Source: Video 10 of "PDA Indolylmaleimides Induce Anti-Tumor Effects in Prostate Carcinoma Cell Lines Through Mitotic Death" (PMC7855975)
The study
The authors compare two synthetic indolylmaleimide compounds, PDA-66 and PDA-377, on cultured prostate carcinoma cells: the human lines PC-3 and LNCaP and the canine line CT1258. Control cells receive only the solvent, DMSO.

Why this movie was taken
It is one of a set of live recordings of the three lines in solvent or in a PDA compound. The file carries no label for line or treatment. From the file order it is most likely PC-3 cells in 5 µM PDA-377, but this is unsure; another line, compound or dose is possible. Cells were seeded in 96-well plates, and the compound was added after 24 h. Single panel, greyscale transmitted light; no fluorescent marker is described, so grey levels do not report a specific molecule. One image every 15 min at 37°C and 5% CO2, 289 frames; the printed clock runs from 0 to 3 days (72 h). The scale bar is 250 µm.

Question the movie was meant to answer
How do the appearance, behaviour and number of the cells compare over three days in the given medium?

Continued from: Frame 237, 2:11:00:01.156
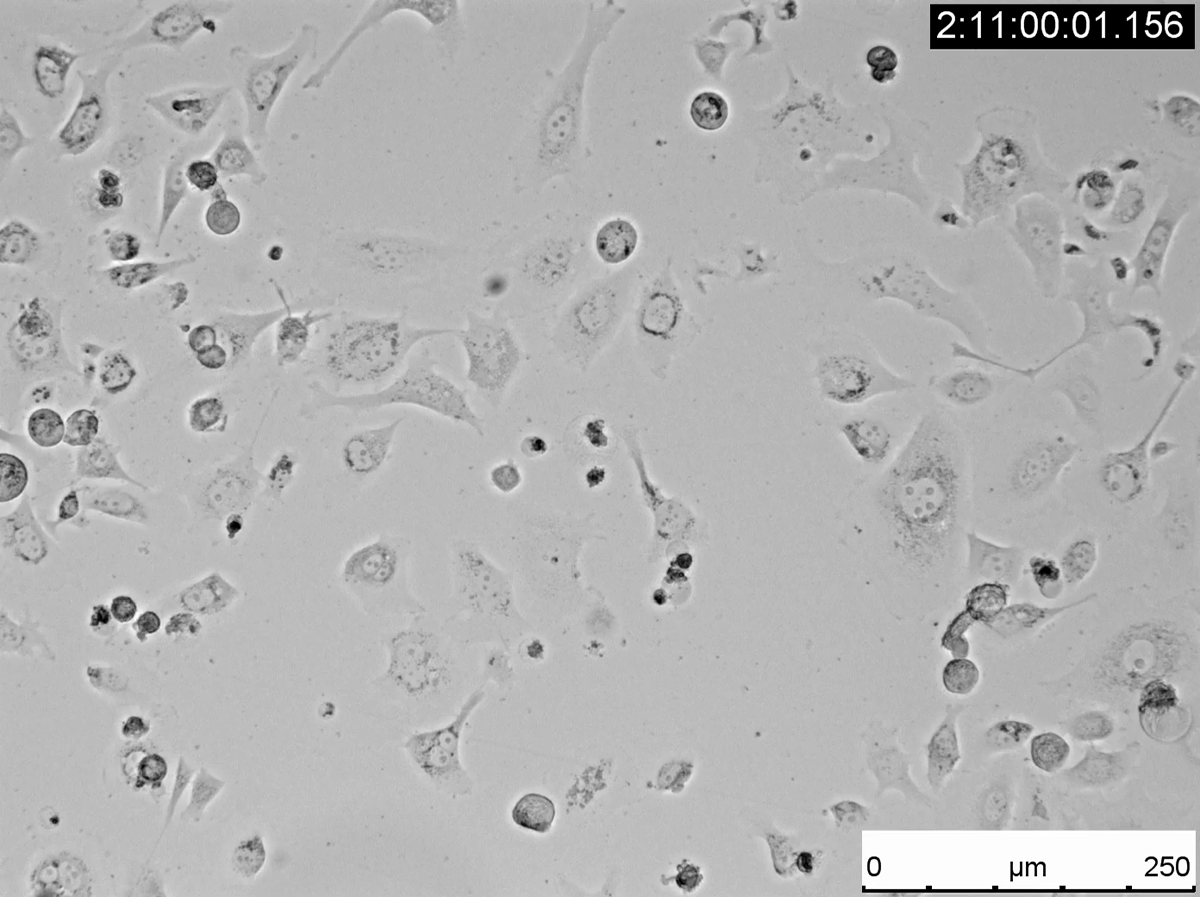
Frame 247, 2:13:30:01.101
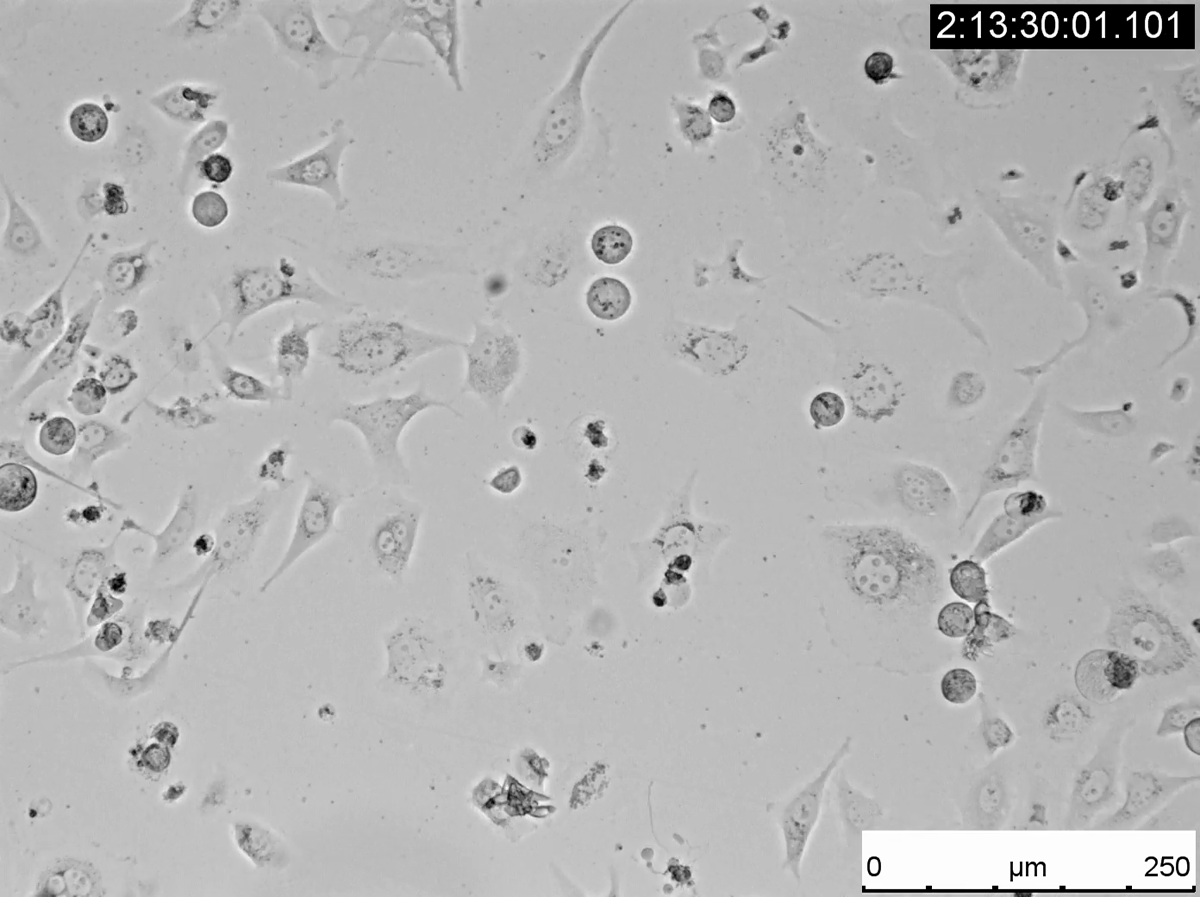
Rounded cells are resolving in very different ways, so spindle and cortical competence still vary widely from cell to cell. At the right border, a sphere present by 2:11:30 shows a bar at 2:11:45, probably a chromosome plate. It is two touching round cells by 2:12:30, and these are flattening by 2:13:15. The lower-right sphere beads at 2:11:30, then leaves two bodies that flatten by 2:12:15, so blebbing can precede apparent cleavage.

The bulb-with-tail cell, once vacuolated, stretches into a rough rod, sheds small vesicles and narrows to a bridge by 2:12:15. It ends as a pear-shaped bulb joined to a strand and ruffled debris, without daughters, so the cell is probably dying. The clean sphere now touching it is a separate cell: the flat neighbour lying beside the rod at 2:12:00 rounds up by 2:12:30. The lower-centre sphere, round for about half a day, collapses into dark folds by 2:12:45, its fate open.

Entry continues: flat cells at upper left and below the mid-field sphere round by 2:13:30. That adjacent mid-field pair is therefore two separate cells, not daughters.

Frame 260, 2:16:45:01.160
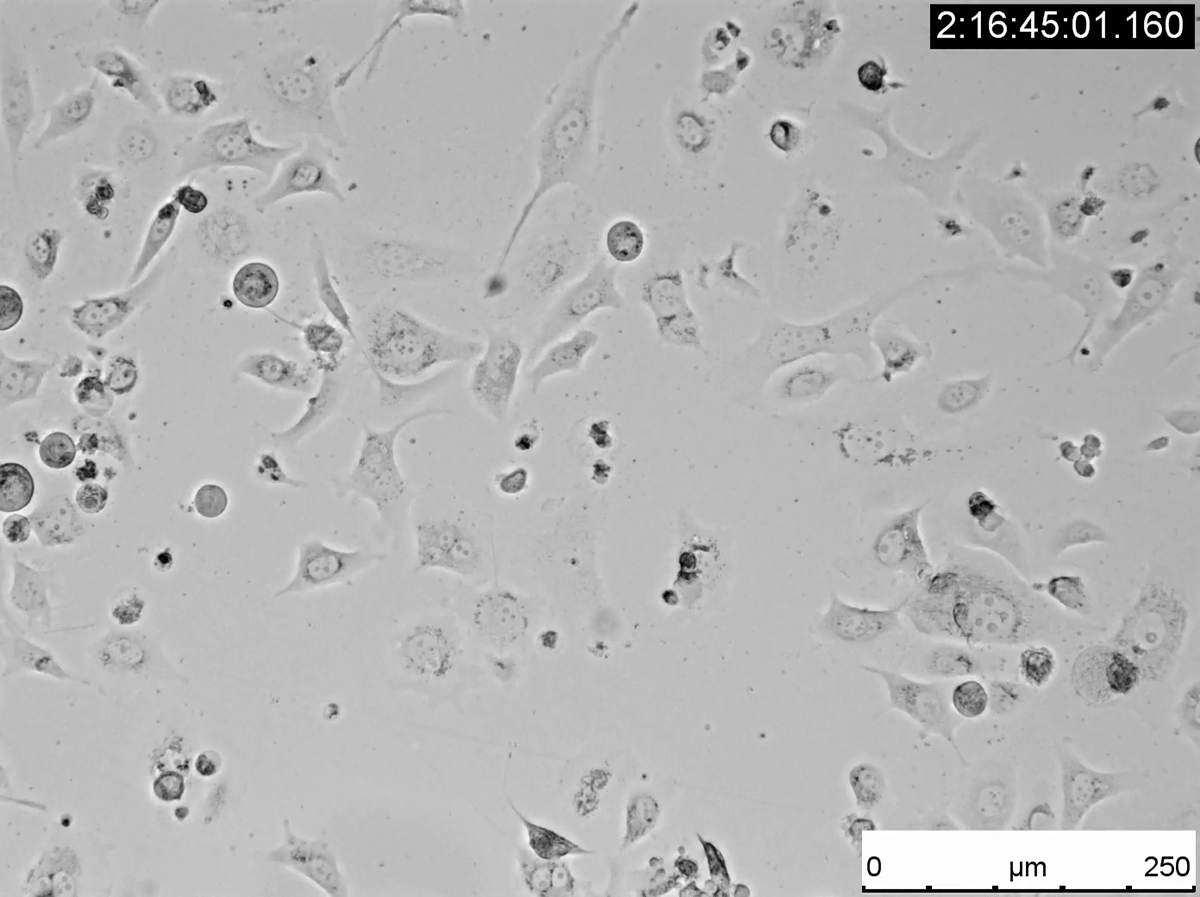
Rounded cells again leave by every route, and one bears nuclear signs of failed division. The pale left-hand sphere turns polygonal by 2:14:30 and flattens without blebbing as one cell with a honeycomb of small nuclear compartments, fitting mitotic slippage with micronuclei. The lower mid-field sphere instead beads by 2:15:00 and is followed by two flat neighbours, while its partner waits. The upper-left sphere cleaves into two by 2:15:30, little more than two hours after rounding. At right, a sphere seen by 2:15:45 becomes about four small round bodies by 2:16:45; multipolar cleavage and apoptotic fragmentation both fit.

The lower-centre cell, left with its fate open, spreads into a star by 2:14:00, favouring survival. Near the multi-nucleolated cell, the sphere beside the torn, once-vacuolated cell is two round cells by 2:16:00, while the torn cell itself crumples to debris from 2:15:15, which supports its death.

Two left-hand cells round by 2:15:45, and small dark bodies they carried now lie beside them. Release as adhesions are lost suggests surface tethering rather than engulfment.

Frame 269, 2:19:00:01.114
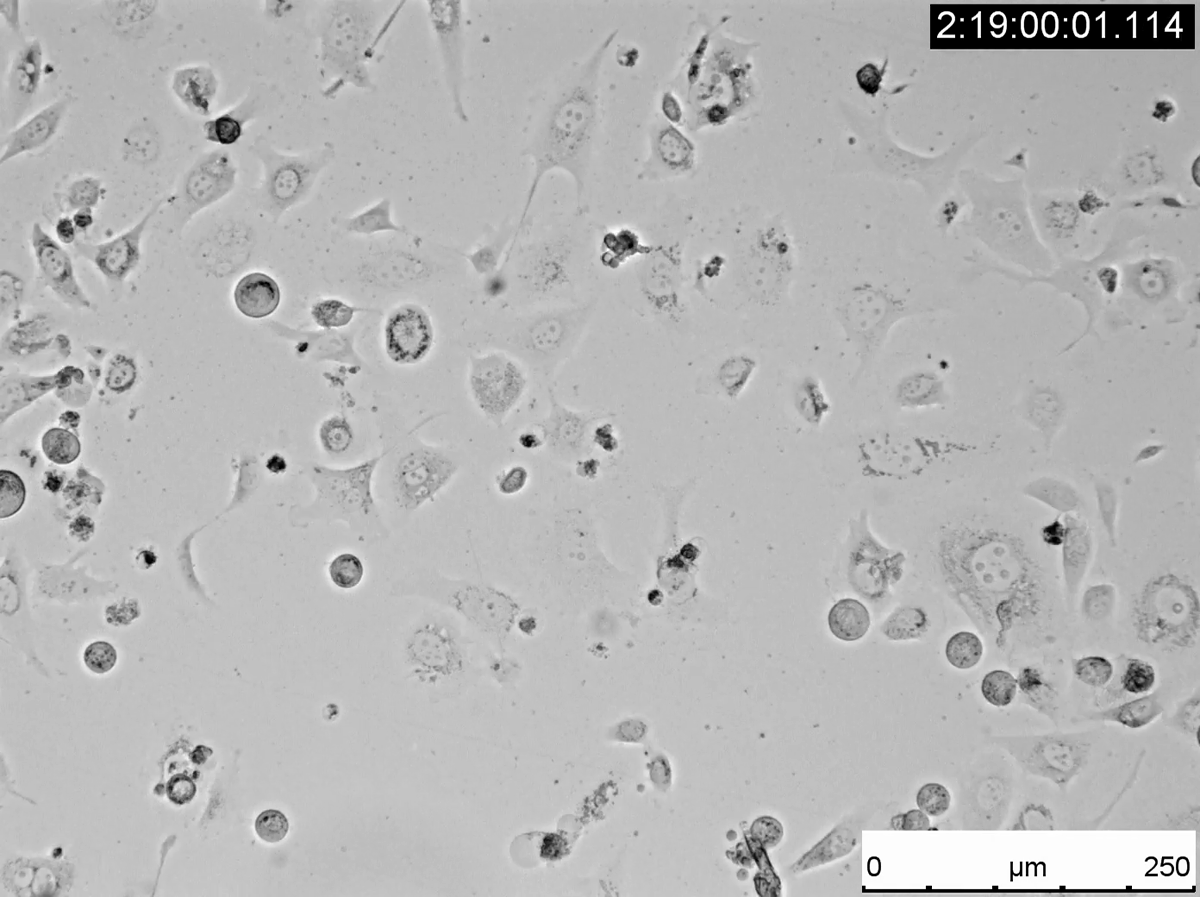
Division now works quickly in some cells while others are still failing it. A cell beside the lower-central granular debris rounds by 2:18:00, is two touching bodies by 2:18:30 and two separate small cells by 2:19:00, so its spindle and contractile ring act at close to normal speed. The pale left-hand sphere stays whole to 2:17:45, divides by 2:18:00, and its probable daughters spread within half an hour and crawl apart. By contrast, the upper-central sphere breaks into a dark blebbed cluster after 2:18:15; slippage, faulty cleavage and apoptosis remain open.

Entry continues: several flat cells become spheres, and the large granular cell left of centre rounds up between 2:18:30 and 2:19:00. The large sphere near it remains undivided.

The cluster of small bodies at right resolves into three joined lobes at 2:17:00, then one broad and one narrow flat cell by 2:17:30. That favours multipolar furrowing with partial re-fusion over apoptosis. At lower centre, the star-shaped cell that had re-spread after its long arrest contracts by 2:18:00 and swells a large clear blister, probably dying with a failing membrane, so its survival was short.

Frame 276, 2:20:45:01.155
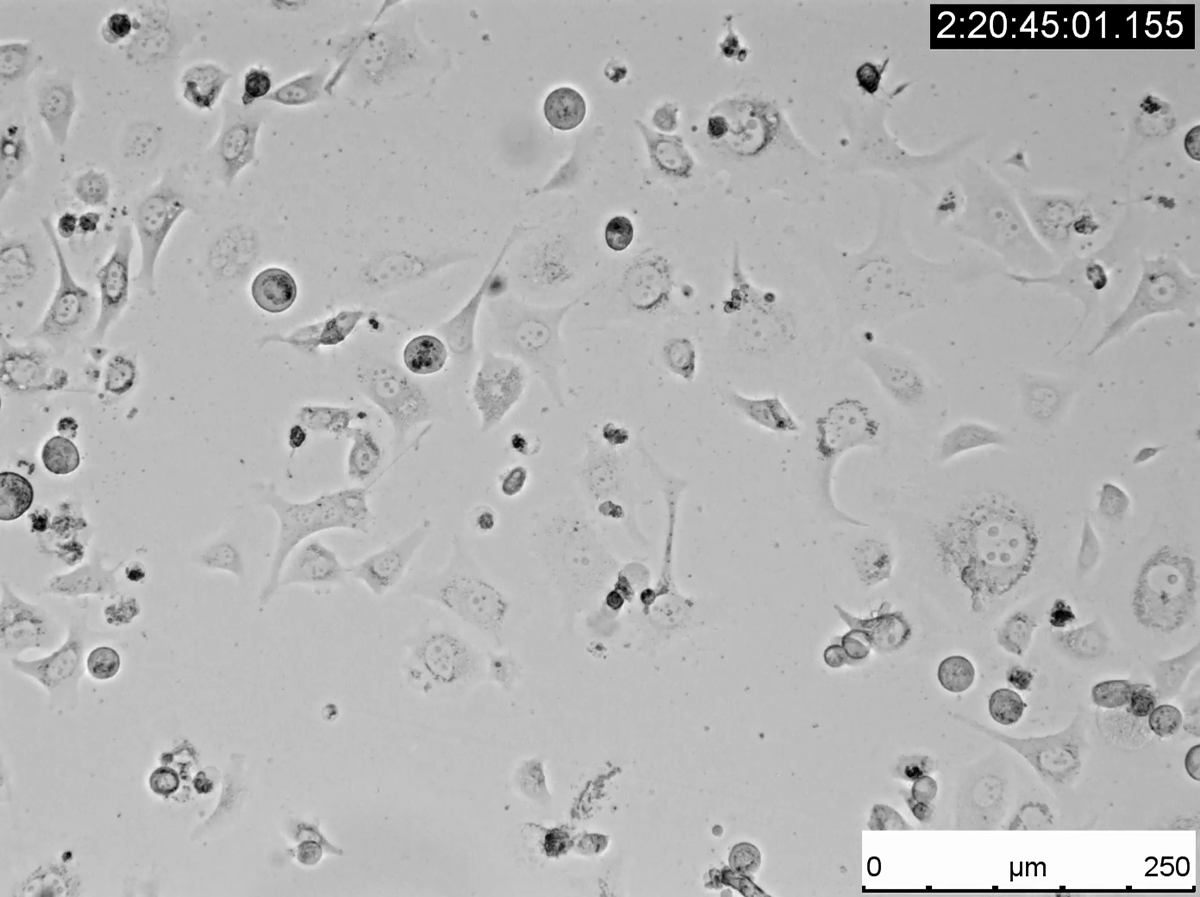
The culture still completes divisions while other cells stall. The sphere right of the left-hand debris, in the lower left-central area, is two touching bodies by 2:19:30 and two flattening daughters by 2:20:15, so its spindle and contractile ring work. The lower-right sphere beside the granular flat cell stays whole until 2:20:15, shows three small bodies at 2:20:30 and two unequal spheres at 2:20:45. This is probably cleavage, perhaps with a third lobe drawn back in, though they have not spread.

The upper-centre spindle cell rounds between 2:19:30 and 2:20:00. In the recently rounded granular cell, the granule ring breaks into scattered clumps by 2:19:30. Loss of the nuclear envelope at mitotic entry could let organelles into the centre, though rounding alone might rearrange them. The large neighbouring sphere remains undivided.

The upper-central blebbed cluster draws back into one compact dark body by 2:20:15, suggesting renewed cortical tension, but without spreading its survival is open. The dark lower-central cell has lost its blister and remains unspread, consistent with death. Elsewhere a granular right-hand cell pulls in its body and trails a long tail, so cells still migrate.

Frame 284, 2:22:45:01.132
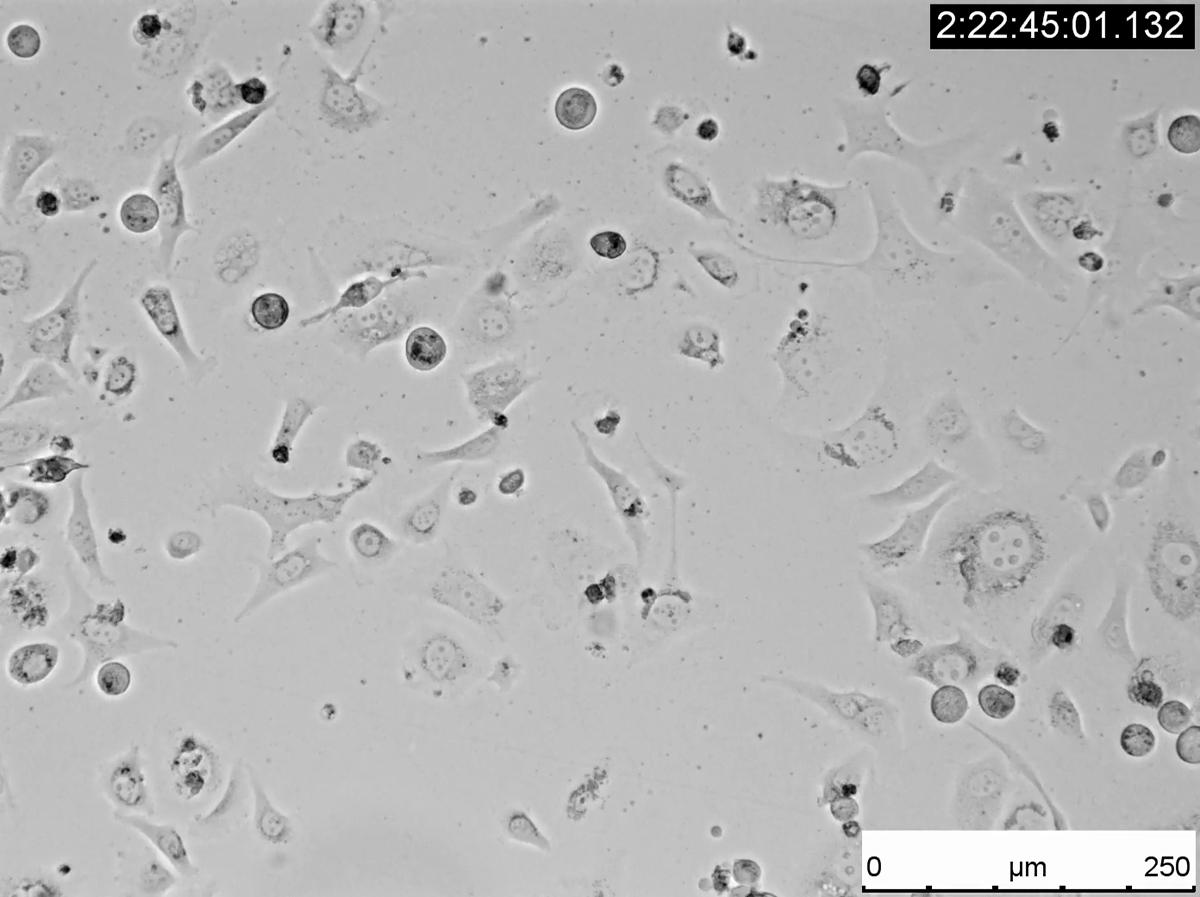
The rounded cells keep leaving mitosis-like arrest in different ways, and one exit again favours slippage. The smaller of the two left-hand spheres is intact at 2:21:00, crumpled by 2:21:15, then draws out pointed processes from 2:22:00. Regained adhesion argues against immediate death, although it remains dark and contracted, with no clear daughters. The large sphere at the left border stays whole until 2:22:00, then gives way to lobed bodies with a clear compartment; faulty cleavage or slippage are both possible.

The two unequal spheres at lower right are replaced by flat cells, which strengthens the reading of cleavage. Entry continues as an upper-left flat cell rounds by 2:21:30. The large sphere left of centre, round since about 2:15:30, shrinks abruptly at 2:21:15 into a dark core within a crumpled shell, and by 2:21:45 is a smaller, darker sphere. No second body appears, so blebbing with water loss, perhaps the start of death, fits better than cleavage. Its granular neighbour and the upper-centre sphere stay undivided.

Around them, flat cells still crawl and reshape, so motility is maintained almost three days in.

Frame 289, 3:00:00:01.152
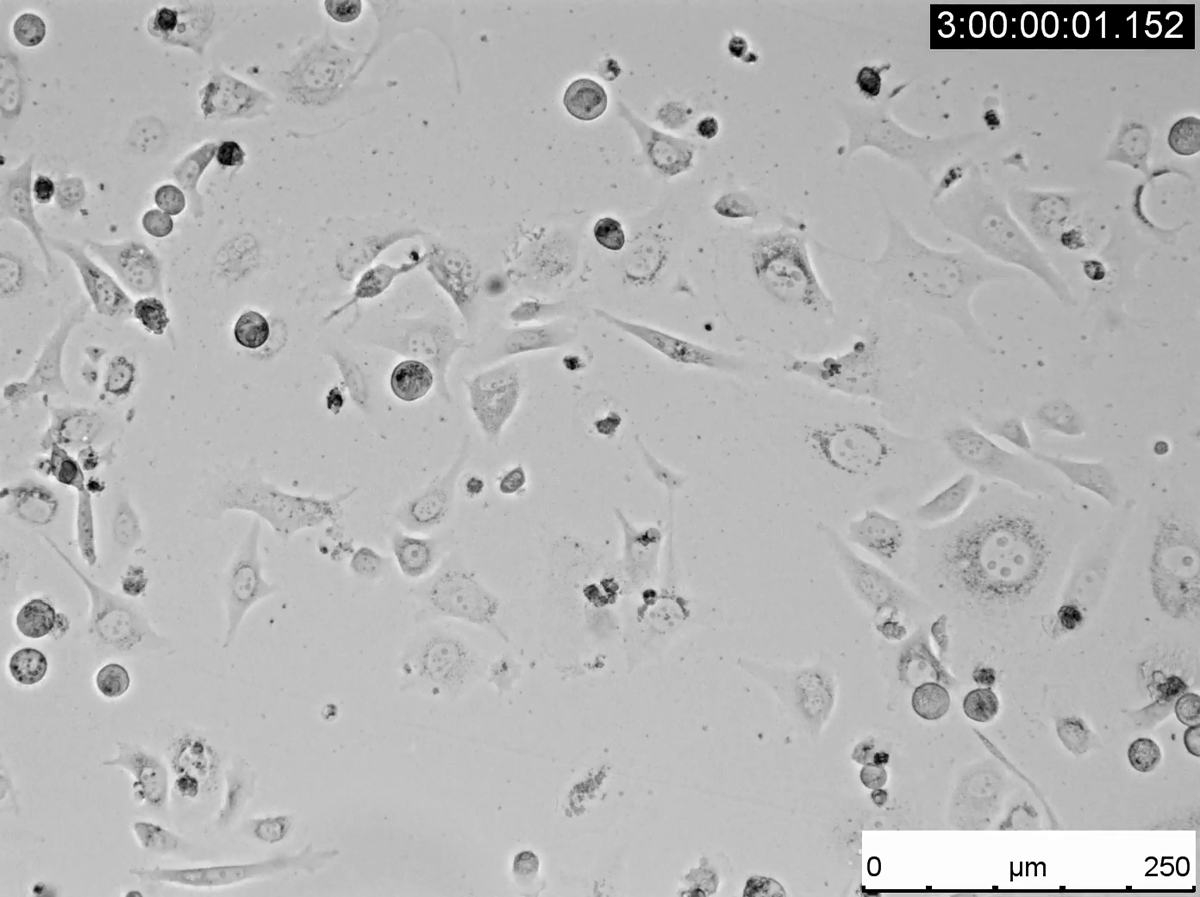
The culture ends still dividing, with arrest and death alongside. The upper-left sphere that rounded by 2:21:30 stays whole to 2:23:45, then is two touching round cells at 3:00:00. Cleavage after about two and a half hours, without beading, implies a working spindle and contractile ring. The granular sphere left of centre and the upper-centre sphere remain undivided; the large neighbour that shrank stays small and dark beside a thin, pale veil, so its survival is doubtful.

A left-hand spindle cell stretches until 2:23:30, then within 15 minutes recoils into a dark, spiky mass that stays unspread; sudden actomyosin contraction in apoptosis is likely. Near the right border, a crescent of cell material surrounds a large clear space by 2:23:30, possibly a giant vacuole or blister.

Over three days, cells kept crawling but left much of the plastic bare, and the roughly 65 cells of the start have become only about 90-95 that look alive. Large, multi-nucleolated cells and dark remnants fit variable mitotic failure offsetting successful divisions. Microtubule disturbance by an indolylmaleimide is plausible, but this movie alone cannot identify the treatment.

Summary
These carcinoma cells move between flat, crawling interphase and a rounded, mitosis-like state. Spindle readiness and actomyosin contraction probably set how each one leaves it. Rounding began within hours: about a third of the cells were spheres at 6:00, and many of these stayed undivided until 12:45–16:00. Two later mid-field spheres lasted about 17 and 20 hours before each became one large flat cell beside a small spread fragment (1:18:30–1:21:15), fitting slippage or grossly unequal cleavage.

Exits varied. Some cells blebbed or split into three or four bodies and re-spread (6:00, 13:15, 2:17:00). Others cleaved into two, as at 1:02:45, 1:07:00 and 1:13:00, and one within about two hours of rounding (2:04:30–2:06:15). Still others collapsed into dark remnants, probably by apoptosis (1:15:00, 1:19:00, 2:23:45). The cell that died at 1:19:00 had re-fused around a cluster of nuclear compartments 28 hours earlier, so re-spreading was not always rescue. At 3:00:00 one pair had just cleaved while other spheres waited. Without a DNA marker, mitosis, ploidy and cause of death remain inferred.

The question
This movie answers partly. In this medium, compact and modestly spread cells become a mixture of thin crawlers, large multi-nucleolated cells, persistent spheres and dark remnants. Motility persists. By eye, about 65 cells become only about 90–95, and texture covers roughly 20% of the plastic at the start and under half at the end. The likeliest matching solvent movie in the set, also unlabelled, goes from about 20% to about 90% cover. In automatic tracks of spheres lasting at least half an hour, 31% lasted beyond three hours here and 15% there, and sampled control cells often cleaved within about an hour. Delayed and faulty mitosis, with death, therefore plausibly limits growth. Tracks can break, dead spheres are included, and the identities of both movies rest on file order. In other work PDA-66 depolymerised tubulin and PDA-377 slowed lymphoma-cell proliferation (PMC5085236), which fits but does not identify the treatment.

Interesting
1. Violent blebbing often preceded re-spreading (6:00–7:00, 12:45–14:45, 1:18:30–1:21:15). It may reflect cortical contraction during slippage or faulty cleavage, so shape alone would overcount apoptosis. Yet a re-fused cell died a day later, as did a star-shaped cell within hours (2:14:00–2:20:45). Survival after blebbing is clear; its mechanism is not. H2B and caspase-3/7 reporters, with single-cell tracking, would test this.

2. One cell swelled perinuclear vacuoles from 1:02:00, which fused, shrank and had cleared by about 2:04:00. The same cell then rounded with visible nucleoli (2:07:30), stretched, tore and crumpled by 2:15:15. In other work PIKfyve inhibition causes reversible vacuolation (PMC10803372), and PDA-treated lymphoma cells also showed vacuoles (PMC5085236). Whether the vacuoles caused its death is unknown, and one cell cannot show a drug effect. Dextran uptake, LAMP1 and Rab7 labelling, and dose comparison would help.

3. Long rounding became rarer: about 40–47% of tracked spheres forming on day one lasted beyond three hours, against about a fifth of those forming between 48 and 60 hours. The compound could be wearing off, resistant cells could be enriched, or early cells could be poorly attached. Duration did not strictly set outcome, since one sphere cleaved cleanly after about nine hours. Re-dosing, washout, compound measurement and lineage-resolved mitotic timing against DMSO would discriminate.

